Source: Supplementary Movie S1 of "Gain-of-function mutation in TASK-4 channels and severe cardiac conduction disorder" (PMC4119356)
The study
The authors found a variant (G88R) in KCNK17, the gene for the potassium leak channel TASK-4, in a patient with a cardiac conduction disorder and ventricular fibrillation. They test what normal and variant channels do in frog oocytes and cultured cells, including HL-1 cells, a cardiomyocyte line able to beat in culture.

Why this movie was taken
It belongs to a set of three comparing untransfected HL-1 cells with cells given EGFP-tagged normal TASK-4 or EGFP-tagged G88R. From the order of citation this is most likely the untransfected control, but the caption does not say so. A confluent layer is filmed in supplemented Claycomb medium (which contains norepinephrine). Single panel, greyscale transmitted light (called bright-field in the methods; phase objective, 40×), no fluorescent marker shown. Exposure 70 ms per picture, 14 frames per second, about 15 s in total. No clock or scale bar; scale not stated.

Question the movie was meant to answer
Do the cells in the layer contract during the recording and, if so, how often, how regularly and where in the field?

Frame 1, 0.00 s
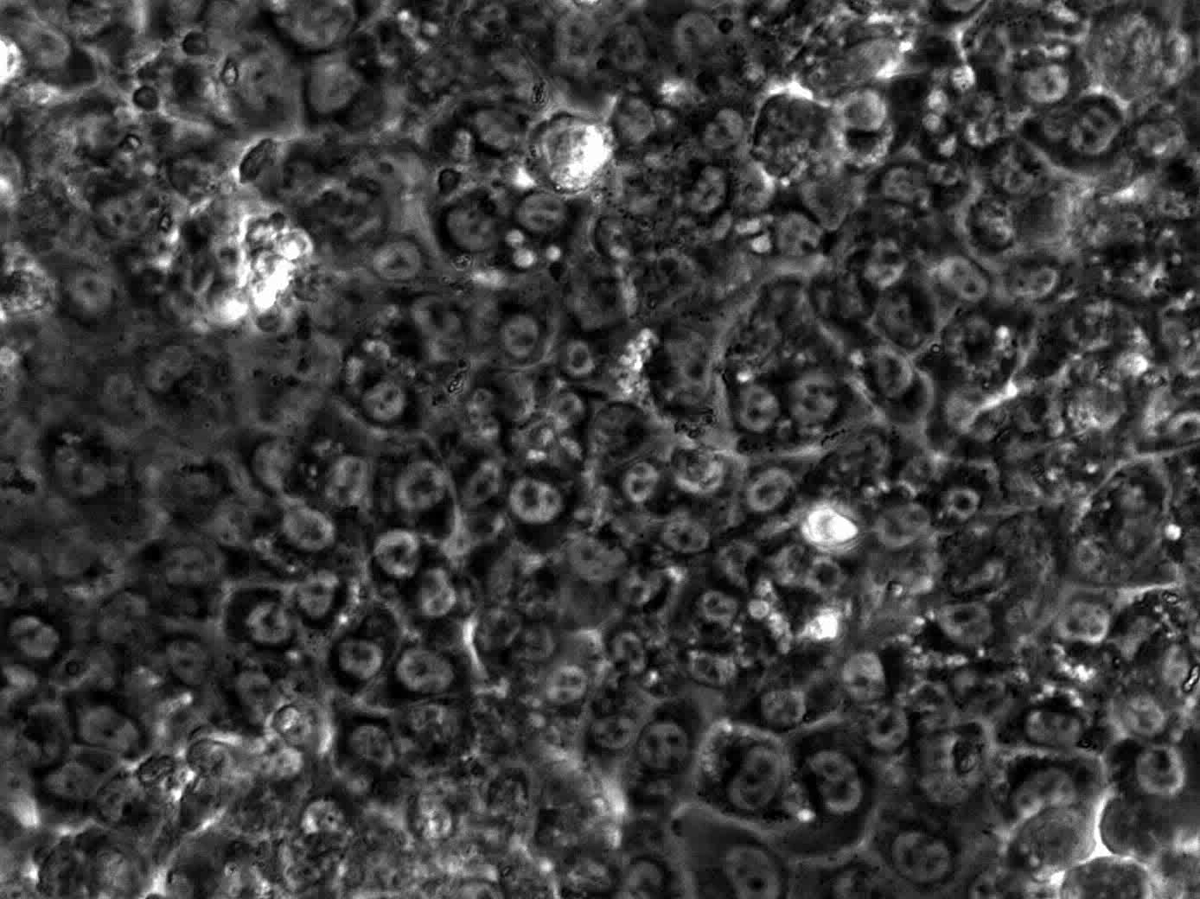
These are HL-1 cells, a line derived from mouse atrial cardiomyocytes, packed into a sheet in which some cells can pace themselves and others may simply follow. In pacemaking cells, inward currents, including the HCN "funny" current and calcium currents, together with calcium released from internal stores, drive the membrane to threshold. HL-1 cultures are mixed in this respect: the funny current was reported in only about 30% of cells patched (PMC3938655), and in one study the contracting cells did not stain for HCN1, HCN2 or HCN4, although strongly contracting clusters often lay near HCN4-positive ones (PMC4490601). The action potential admits calcium, calcium triggers further release, and the myofibrils shorten. Gap junctions pass the current on, so a coupled sheet can beat together. Norepinephrine in the medium favours this through adrenergic signalling, whereas a potassium leak such as TASK-4 pulls the membrane toward the potassium equilibrium potential and should slow or silence firing. If this is the untransfected control, it sets the rhythm against which added channels are judged.

The layer is confluent: polygonal cells abut along most borders, giving the contact that coupling needs, and their oval nuclei carry prominent nucleoli, as expected of a line that still proliferates. Granules or vesicles crowd some cells, and a few rounded, highly refractile cells or clumps are probably dying or detaching, though a bright rounded cell could also be in mitosis. One still cannot show whether any cell is contracting; that requires nuclei and borders to shift and return together.

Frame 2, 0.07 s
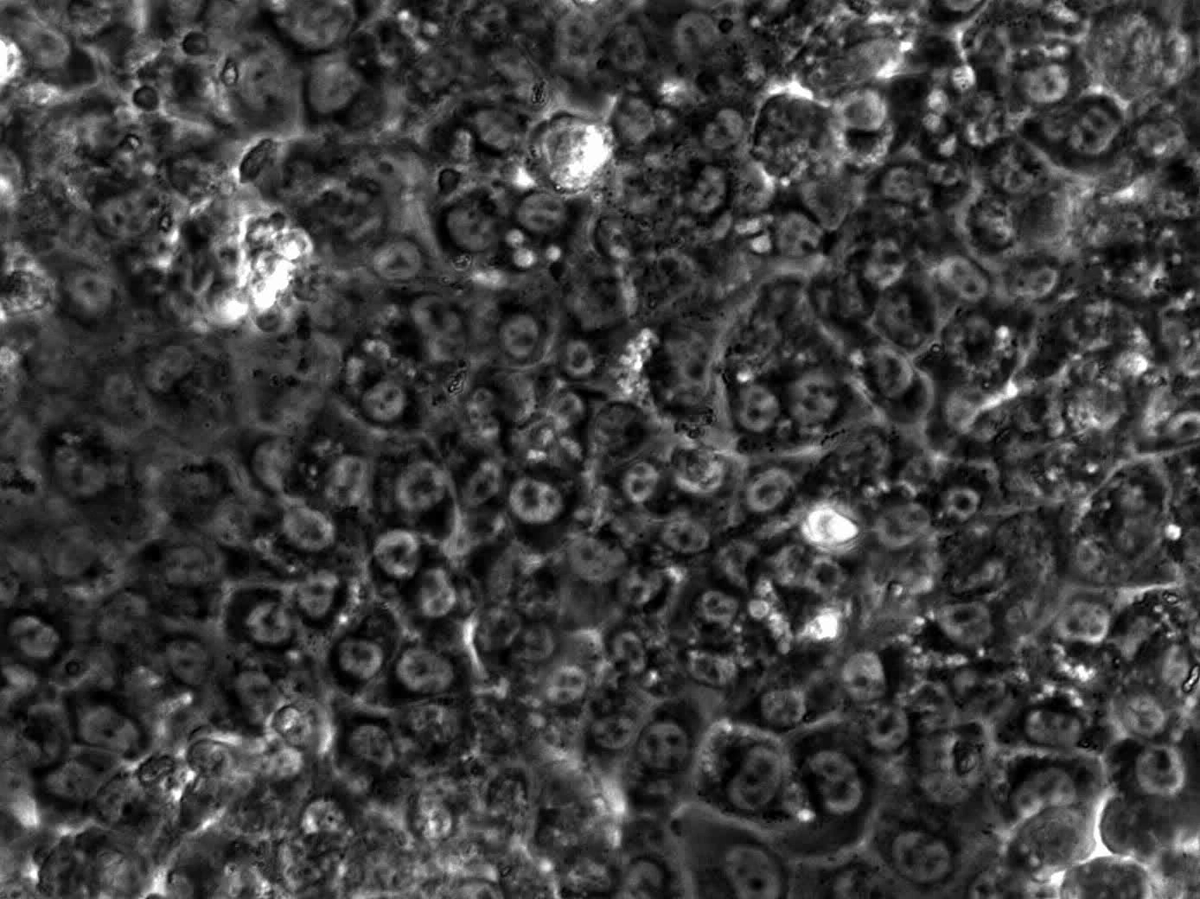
The sheet is mechanically quiet across this 70 ms step: nuclei, cell borders and granules, including those in the densely packed cells left of centre, keep their positions, with no shared shift toward a contracting patch. The slight differences in texture are no larger than frame-to-frame noise.

The simplest reading is that the myofibrils are at rest, either between beats or in cells that are not beating. In cardiomyocytes generally, shortening takes roughly a tenth of a second or so and the rest between beats is usually longer, so catching a still interval is likely even in an active layer. Stillness also says little about voltage: the pacemaker currents could be slowly depolarising the membrane toward threshold now, and transmitted light would not show it. This pair gives a resting reference for judging later displacement, but no rate or rhythm yet.

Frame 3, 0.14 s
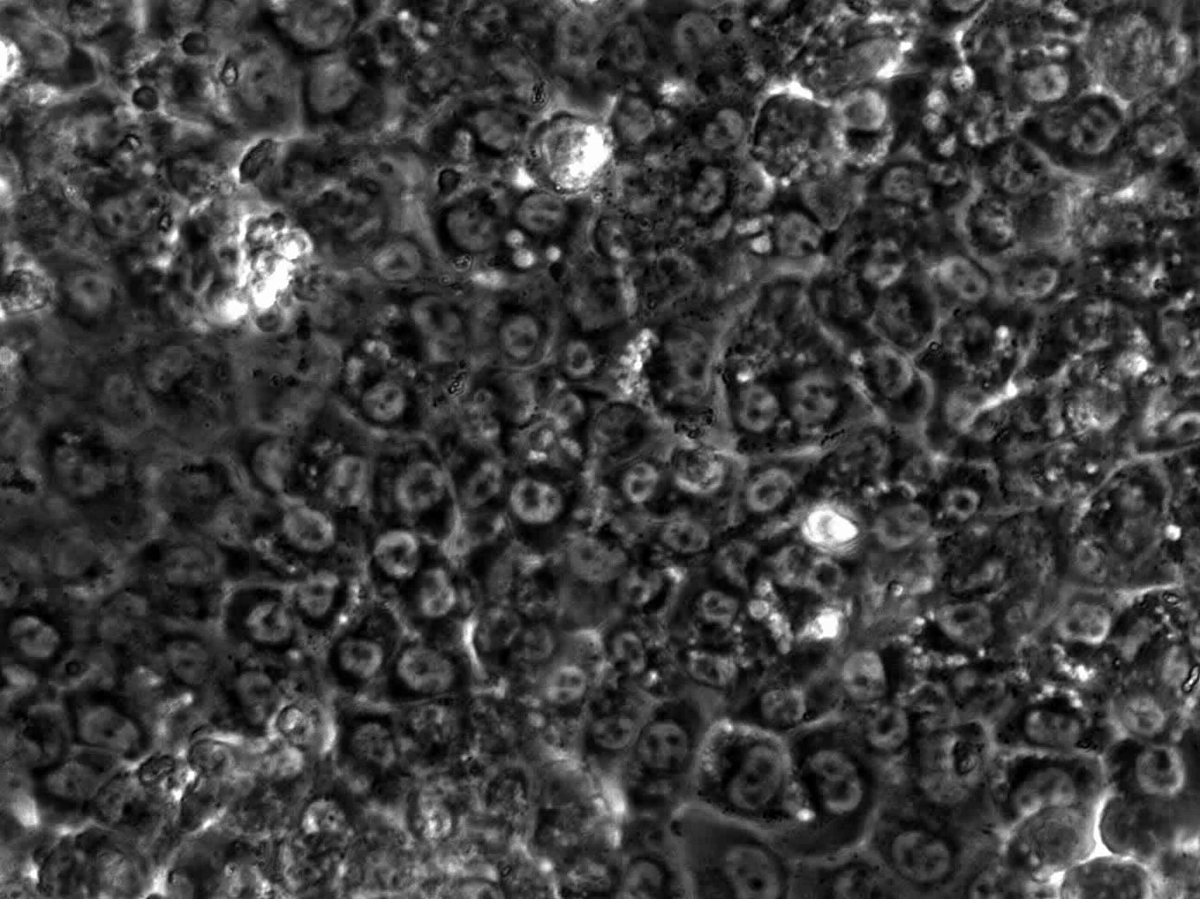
The sheet contracts. Between 0.07 and 0.14 s nuclei, cell borders and granules shift together in several separate patches, and the tissue reaches about the peak of a twitch within one picture interval. The strongest patch lies toward the lower left of the layer, where nuclei and a bright border move by up to roughly a fifteenth of a nuclear width toward a common centre, as expected if cells there shorten and draw in their neighbours. Smaller inward movements appear among the densely packed cells left of centre, in the granule-rich cells around and below the lower bright cell, near the right margin and at the upper right. Cells at the left edge beyond the refractile clump instead move outward, away from the clump, probably pulled by cells shortening beyond the field.

Patches with different pull directions argue against a knock to the dish or drift, and their start within the same 70 ms interval suggests one excitation shared through the sheet. Such speed suits calcium-triggered shortening and is far too fast for migration. Between the patches, including the dim cells below the clump and much of the upper centre, tissue hardly moves, so those cells either shorten too little to see or are not excited. One twitch gives no rate yet.

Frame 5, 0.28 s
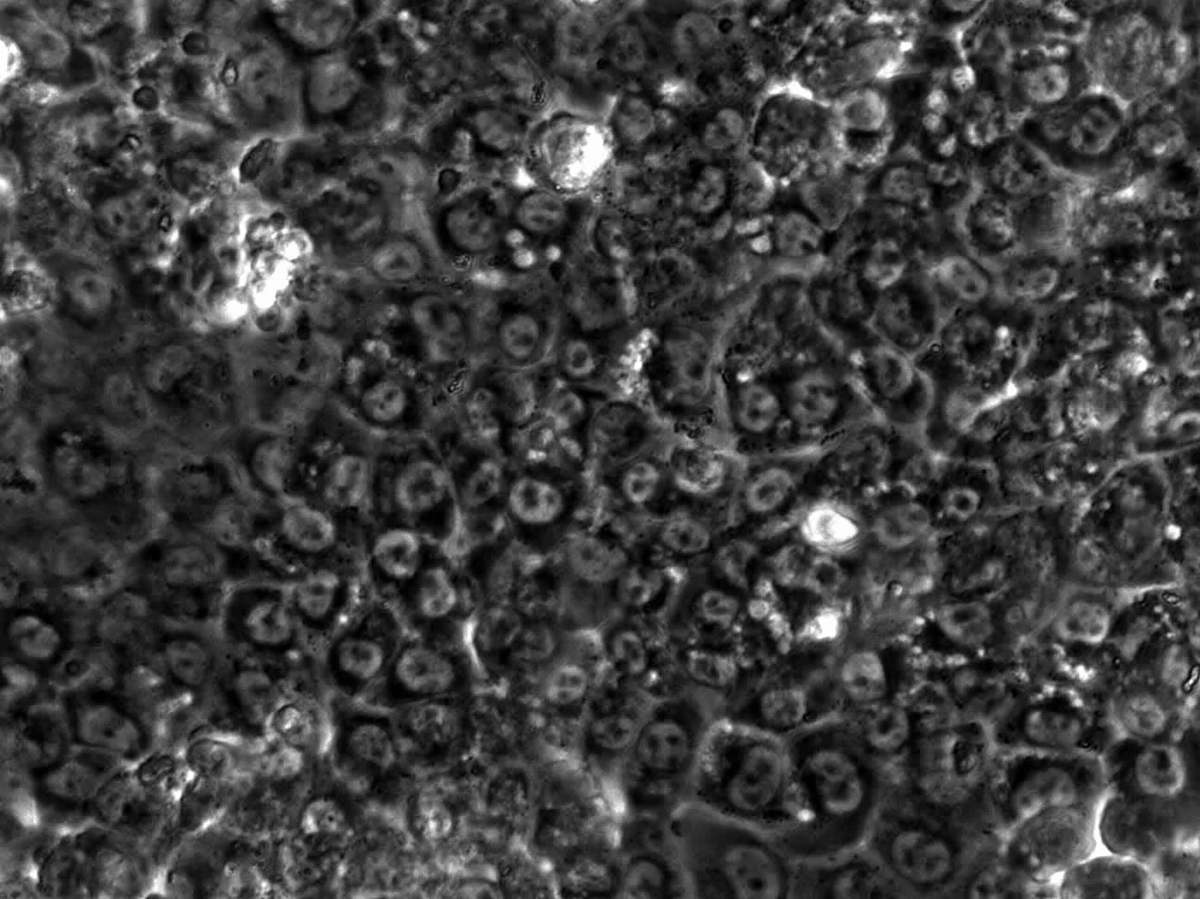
The sheet relaxes. The patches that drew in at 0.14 s let go together: about half of the movement is undone in the first 70 ms and almost all of it by 0.28 s, with nuclei, borders and granules returning toward their resting places. The shift near the small refractile cell right of centre is part of this return, shared by the granules and cells around and below it, and the same recoil occurs at the lower left, among the packed cells left of centre, at the upper right and near both side margins.

This out-and-back movement makes the event at 0.14 s a true beat. In cardiomyocytes relaxation follows as calcium is pumped back into its stores and out of the cell, the cross-bridges detach, and stretched neighbours and attachments spring back. Relaxation takes about twice as long as the visible shortening, as is usual for a twitch. The other cells remain nearly still, so they were neither shortening visibly nor being pulled far. A second beat is needed before there is a rate.

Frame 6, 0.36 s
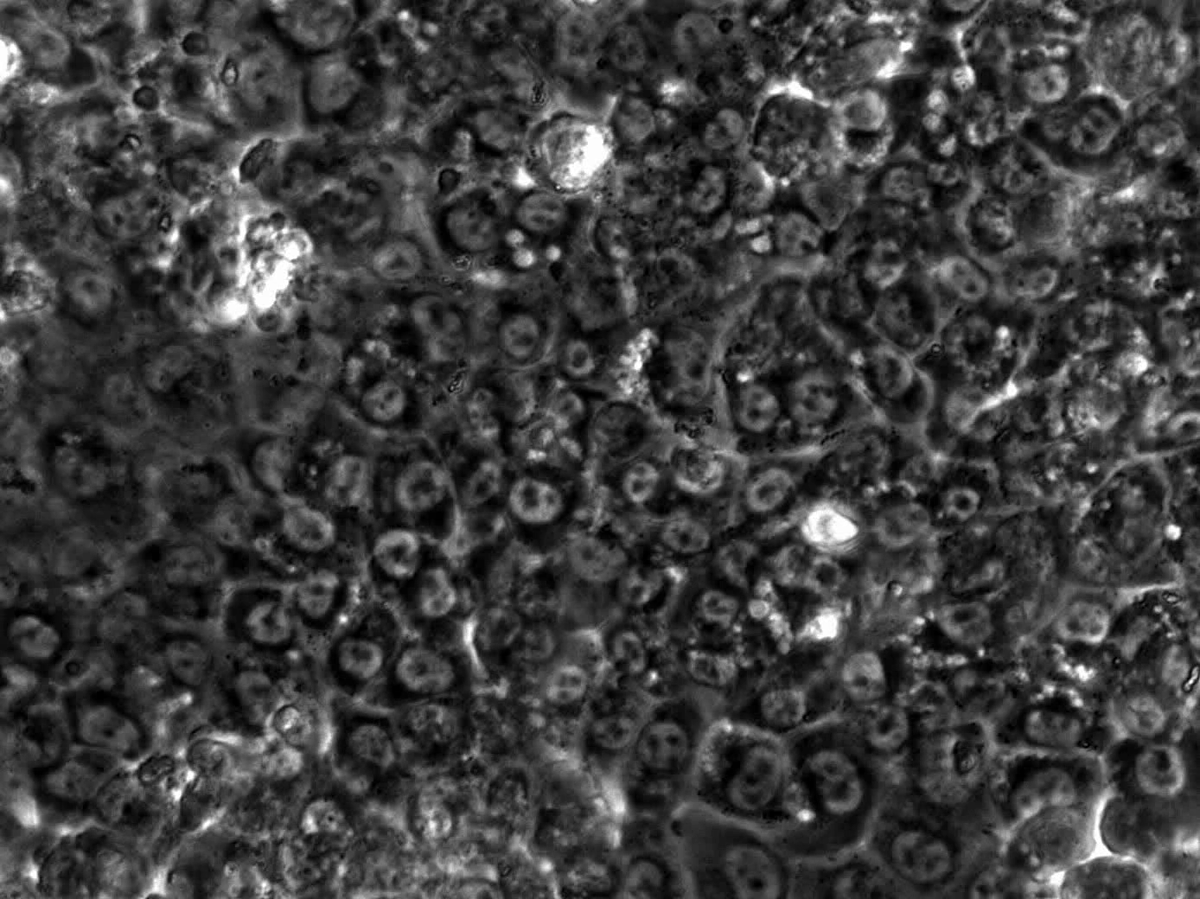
The sheet completes its relaxation and comes to rest. Only the last tenth or so of the beat's movement is recovered in this step, and the clearest remainder is at the left edge, where the granule-rich cell and its surroundings slide slightly inward, back toward the refractile clump. This reverses the outward pull those cells underwent at 0.14 s, so it is late recoil and no new contraction.

The left-edge cells settle a little later than those elsewhere. They are perhaps tethered to cells beyond the field that relax more slowly, or they recoil passively through tissue that damps the return; the movement alone cannot separate these. The patches at the lower left and right of centre have almost stopped. One full cycle of shortening and recovery has therefore taken about a quarter of a second, and the cells are in mechanical diastole, when pacemaking currents could be carrying some of them toward the next threshold. Rate and rhythm remain unknown after a single beat.

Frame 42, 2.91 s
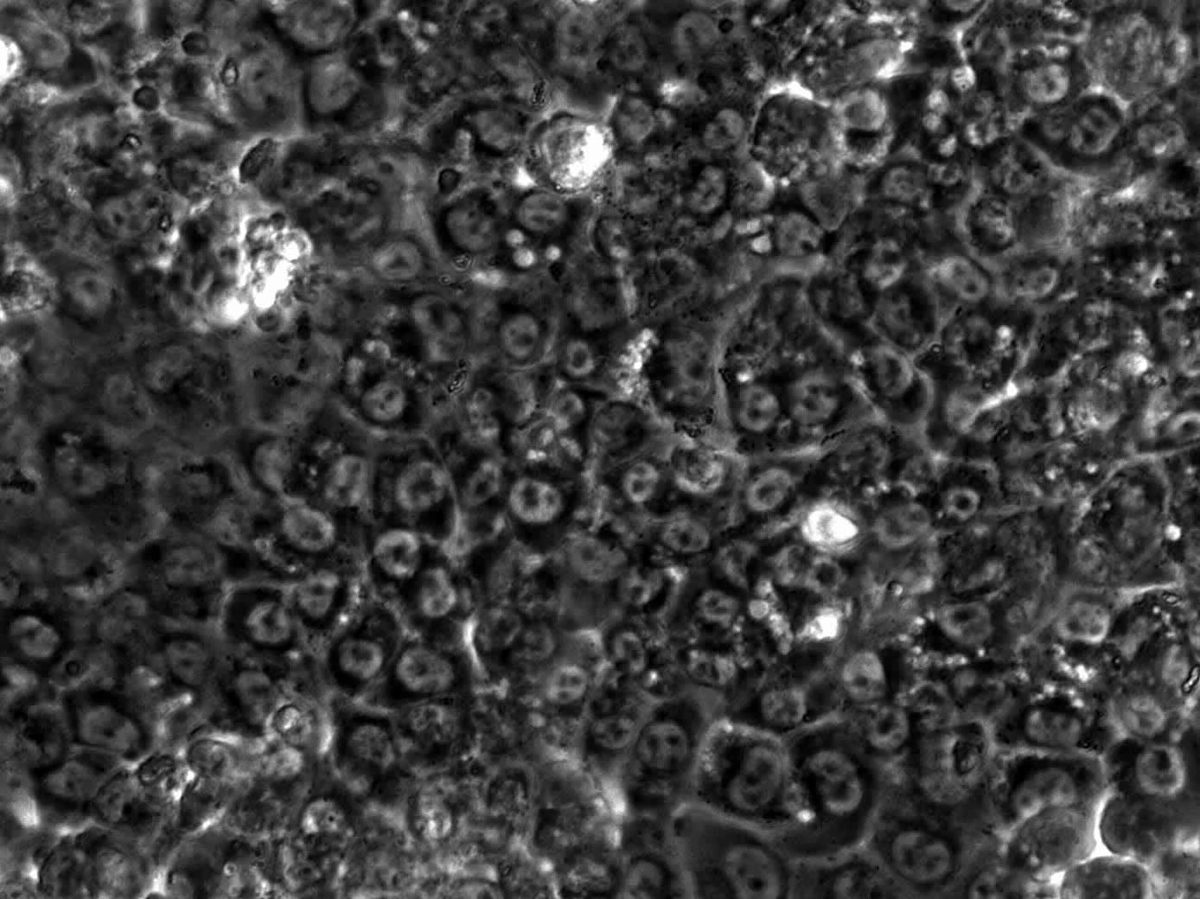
The sheet beats steadily: seven more twitches peak between 0.50 and 2.63 s, one every 0.36 s or about 2.8 per second, and by 2.91 s the cells are back in diastole. Each time the same patches draw in together: the strong one at the lower left, the packed cells left of centre, the granule-rich cells around and below the lower bright cell, and those at the right margin and upper right. Cells at the left edge are pulled outward on the same beats. Comparing only the first and last moments hides all this, because both fall in the rest phase and every structure has returned to its place.

No patch skips a beat or runs at its own pace. That common rhythm across separated patches is best explained by excitation passing through gap junctions from one source, including through cells that barely move. Independent oscillators would be expected to drift apart. The tissue is more than half shortened for only about 0.13 s of each cycle, so a real, if short, rest remains for refilling of calcium stores and for depolarisation toward threshold. Full return after each beat rules out migration or a growing contracture.

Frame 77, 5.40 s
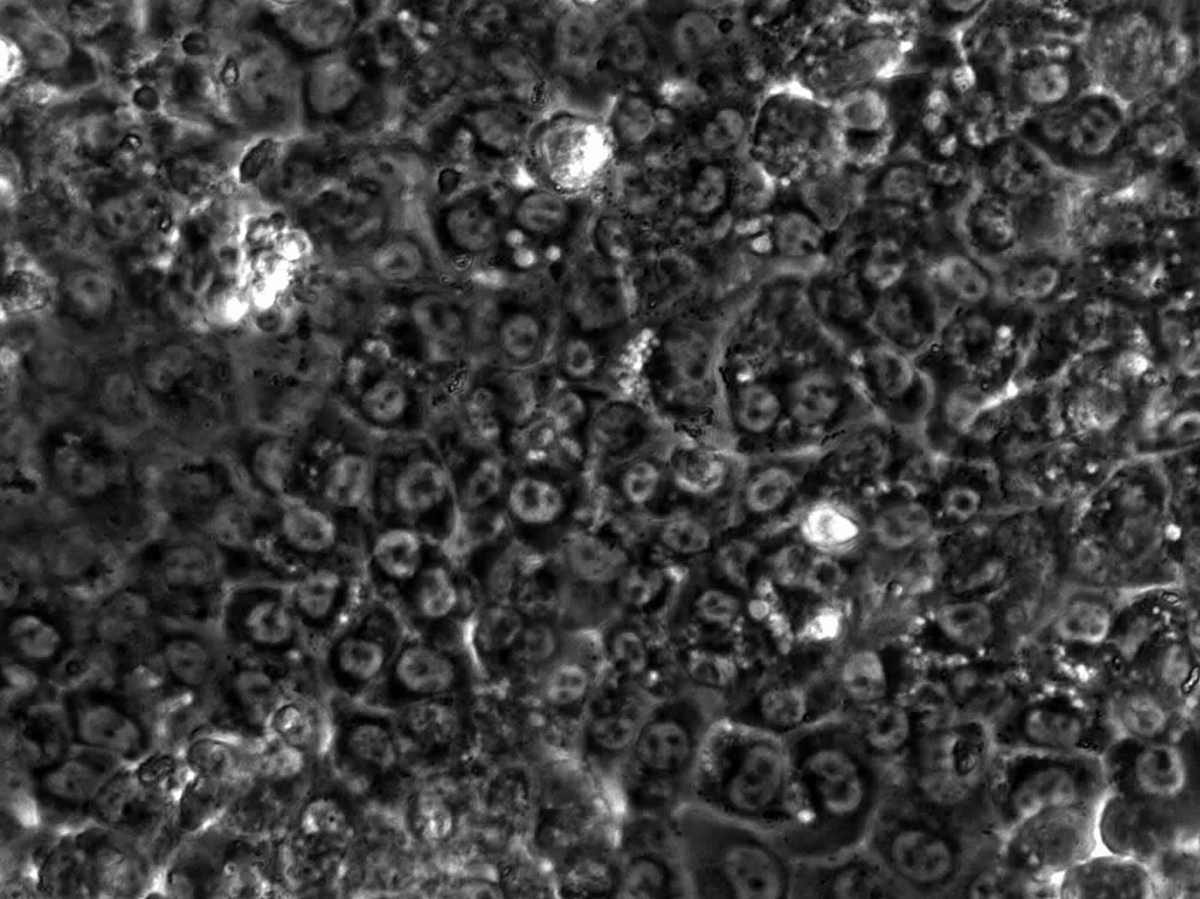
The sheet keeps beating at the same rate, with seven twitches peaking between 2.99 and 5.12 s, and it is again relaxed at 5.40 s. The active patches are unchanged, and the lower left still moves most. Granules and edges near the lower bright cell take part, but they are one of several places that shorten on every beat. Pull in different directions from patch to patch argues against vibration of the dish.

Complete mechanical return after every beat shows that calcium falls far enough between twitches to release the myofibrils. It need not fall all the way: in one HL-1 clone studied elsewhere, calcium transients took about 0.16 s to decay by half and about 0.40 s to decay by 90% (PMC3938655). A cycle of 0.36 s may therefore leave some calcium behind, probably below what sustains visible tension. Adrenergic drive from the norepinephrine could help by speeding reuptake as well as firing, but the movie does not test this. Cells between the patches still hardly move, and may be unexcited or excited with too few aligned myofibrils.

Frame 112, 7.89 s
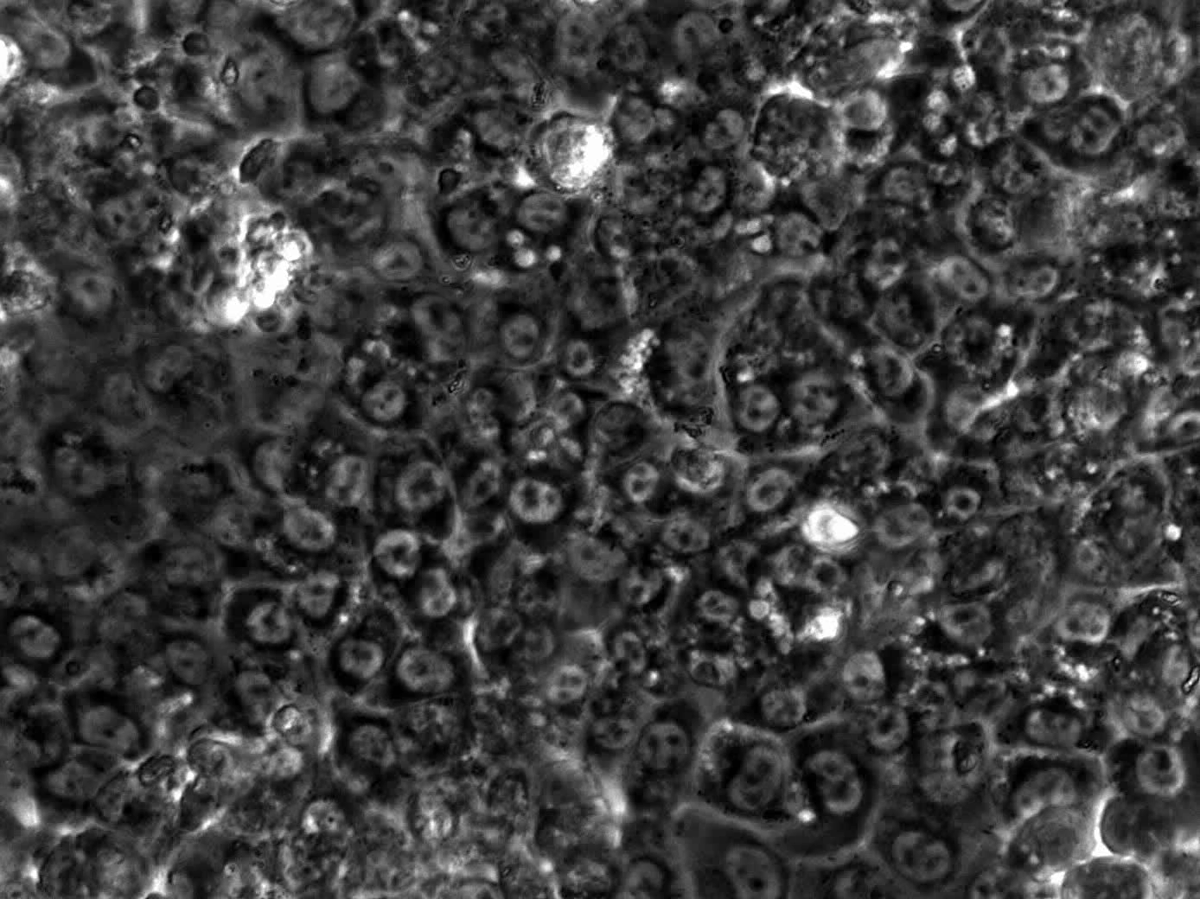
Seven further twitches, peaking from about 5.47 to 7.68 s, keep the interval at 0.36 s, and the cells are relaxed again at 7.89 s. The same patches shorten on the same beats, with no new area recruited and none falling silent. Beneath the lower bright cell, the large cells with clear nuclei and their shared border are drawn along as well, so this patch extends beyond the granules.

Within each patch the tissue moves out and back along nearly the same path on every beat. That points to a fixed layout of contractile cells and anchors: where myofibrils are abundant and aligned, cells shorten, and their neighbours stretch. Just outside the lower-left centre the tissue spreads as the centre draws in, as expected for cells being pulled. Displacement alone therefore overstates how many cells are active. The unchanging pattern also argues against random vesicle jiggling, which would not repeat in time with the beat.

